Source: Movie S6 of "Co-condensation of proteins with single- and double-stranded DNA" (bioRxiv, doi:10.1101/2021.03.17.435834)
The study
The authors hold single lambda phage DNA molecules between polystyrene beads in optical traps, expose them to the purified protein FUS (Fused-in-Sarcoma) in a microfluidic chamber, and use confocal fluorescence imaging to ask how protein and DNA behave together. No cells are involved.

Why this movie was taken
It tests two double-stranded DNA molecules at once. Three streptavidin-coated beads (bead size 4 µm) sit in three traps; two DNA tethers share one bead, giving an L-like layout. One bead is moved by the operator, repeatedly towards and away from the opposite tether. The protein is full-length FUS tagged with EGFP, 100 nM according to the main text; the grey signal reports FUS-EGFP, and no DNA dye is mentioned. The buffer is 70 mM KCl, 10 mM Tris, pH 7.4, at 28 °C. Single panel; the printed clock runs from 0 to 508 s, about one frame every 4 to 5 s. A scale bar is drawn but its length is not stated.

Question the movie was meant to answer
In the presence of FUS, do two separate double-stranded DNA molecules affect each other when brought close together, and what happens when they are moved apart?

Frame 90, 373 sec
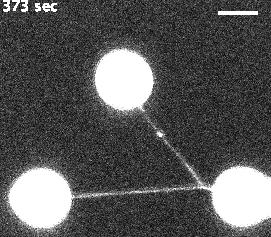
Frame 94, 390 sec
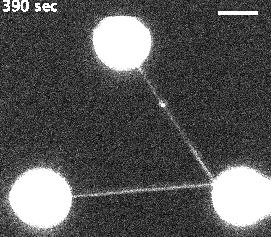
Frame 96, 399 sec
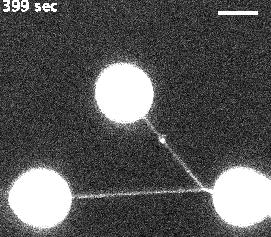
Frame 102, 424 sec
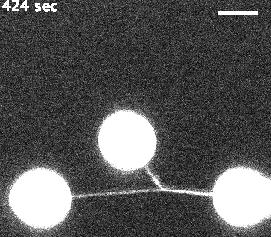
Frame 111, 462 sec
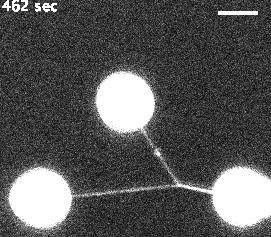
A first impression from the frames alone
DNA-DNA adhesion becomes more tenacious after one DNA has been stretched hard. Seen: at similar bead positions on withdrawal the stem is 2.4-3.2 µm before the stretch (252-256 s) but about 4.6-4.9 µm afterwards (365-369 s), and similar at 453 s. A short stem remains even as the pulled DNA approaches 20 µm (491-495 s). Inference: the pull may have exposed single strands or rearranged FUS so that bridges are stronger. Ageing of FUS over minutes is the main rival. The earlier cycles looked stable, but holding times and speeds were not matched.

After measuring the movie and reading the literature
FUS-zipped DNAs stay joined longer after hard pull
In one pair of FUS-coated DNA molecules, the zipped part opened later in both pull-aparts that followed a hard stretch of one DNA; the stretched DNA had become longer and softer, and the joint resisted peeling more, but that resistance had already been rising before the stretch, so the stretch is not shown to be its cause.

The test that would settle the cause, an unstretched pair of equal age and pulling speed, does not exist in these movies. One measurement goes against the stretch as sole cause: resistance to peeling was already rising before it.

Two FUS-coated DNA molecules share one bead. When the third bead approaches they zip into a common stem; when it withdraws the stem opens. I fitted the three-arm junction in the usable frames and checked overlays.

The longer stem is real, in 2 of 2 withdrawals after the stretch against 0 of 3 before, in one pair. At 11 µm bead distance it went from about 1 µm to 4.1-4.4 µm. Only the last withdrawal kept a clear stem far out, 1.7-1.9 µm at 16.7 µm. The first reader's frames are not quite position-matched.

The stretch changed the pulled DNA. FUS was even before; during the pull dim gaps and puncta appeared, and dim stretches and one punctum stayed, while the lower DNA kept its brightness. The dim level is about half of duplex, near the paper's ssDNA-to-dsDNA ratio of 0.56, so lasting single strand is likely but unmarked. The shared bead's deflection at 12-13 µm fell from about 0.9 to 0.2 px: the tether became longer or softer. It then loads the junction less at the same bead position, so stem length alone does not measure stickiness.

Junction angles give peel load relative to the tension in the lower DNA. All 6 later dwells with stems of about 3 µm or more lie above all 11 earlier ones by the main fit; by a second fit one earlier frame overlaps. But near 5 µm the load ran 0.06, 0.09, 0.12 over the three earlier withdrawals and about 0.13-0.14 afterwards, a gradual climb with its largest step before the stretch. Hysteresis also grew gradually: 0.7, 1.0, 1.4, 2.3 µm. One later dwell opened at a matched rate under 1.5-1.9 times the load; it is a single dwell.

I conclude that a softer tether explains the sudden jump in stem length, on top of a gradual toughening with age or contact. A specific strengthening by single strand remains possible, about one in four to five.

The paper calls zippering reversible and shows only 16, 37 and 88 s; its sticky FUS-ssDNA is within one molecule, and it notes altered DNA mechanics in a single-tether assay. Cohesin's reversible and permanent bridges are the nearest outside analogue opened. Eight searches found no match.

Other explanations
Probabilities for the single main cause of the longer stems, outside the combined account (about 50%) and the stretch-toughening account (about 25%):
1. Softer, longer tether only, adhesion unchanged: 12%. For: clear tension drop; approach stems also lengthened in A3 (10 µm: 4.0 versus 2.9 in A2; 11 µm: 2.4 versus 1.4 in A1), as slack predicts. Against: peel loads above the earlier range; wider hysteresis.
2. Ageing or contact history alone: 6% alone, about 60% as a contributor. For: peel load and hysteresis climb W0 to W1 to W2 before any hard pull; W4 exceeds W3 at 12 µm and beyond. Against as sole cause: stem at 10.5-11 µm is unchanged W1 to W2 (88 s) but jumps 3 µm W2 to W3 (130 s), with the tension drop. Lower-DNA FUS is constant, which excludes FUS accumulation but not bond maturation.
3. Faster pulling: 4%. Later steps were 20-40 px versus about 10-20. W2 is closed about 42 s after withdrawal starts, W4 still has 1.7 µm at 46 s and larger distance; only one dwell is rate-matched.
4. Harder contact: 2%. W3 came closer (bead y 170 versus 162); W4 (161) did not, with similar paired time to W2.
5. Glare, drift, bleaching or display scaling: 1%. Stems under about 1 µm lie in glare and are not used.

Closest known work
Source preprint 10.1101/2021.03.17.435834 (opened, passages and four figures), the nearest: same protein and DNA; reports reversible dsDNA zippering, sticky FUS-ssDNA within one molecule, and altered DNA mechanics after repeated single-tether cycles. Left as new: the longer, more hysteretic stem in later cycles of the two-DNA assay, in one pair.
PMC6881171 (opened, passages): cohesin between two DNAs in dual- and quadruple-trap tweezers; reversible and permanent bridges. Same: two-DNA geometry, two bridge strengths. Differs: a ring complex with loader and ATP; no effect of prior overstretching of one DNA in the passages read.
PMC11101638 (opened, passages): commentary on PARP1-DNA co-condensates holding broken ends, FUS stabilising them. Differs: DNA ends, no stretch history.
Abstract or opening only: PMC10235982 (PARP2 bridging of breaks, about 85 pN), PMC8879225 and PMC11209390 (nucleocapsid condensing one DNA), PMC8510580 (FUS condensate ageing, supports rival 2).
Eight searches gave no paper on stretch history strengthening FUS-mediated DNA-DNA pairing.

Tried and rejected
First junction fit was captured by puncta and glare in frames 88-118; replaced by a clipped-ridge fit with overlay check. Frames 70, 84-85 and 106 and the close-contact frames 53-54 have unreliable junctions and are not used. Stem/(low+top) brightness showed no systematic change (0.65-1.11), so more FUS in the stem is not the explanation. Absolute tension was not attempted because pixel size is assumed and no force is recorded. Shared-bead x was too noisy because the bead is cut by the image edge.
Withdrawn from my first version: that approach curves below 10 µm barely changed (true for A4, but A3 rose by 0.7-1.1 µm), and that ssDNA toughening is about 45% likely; the pre-stretch rise in peel load had been left out.

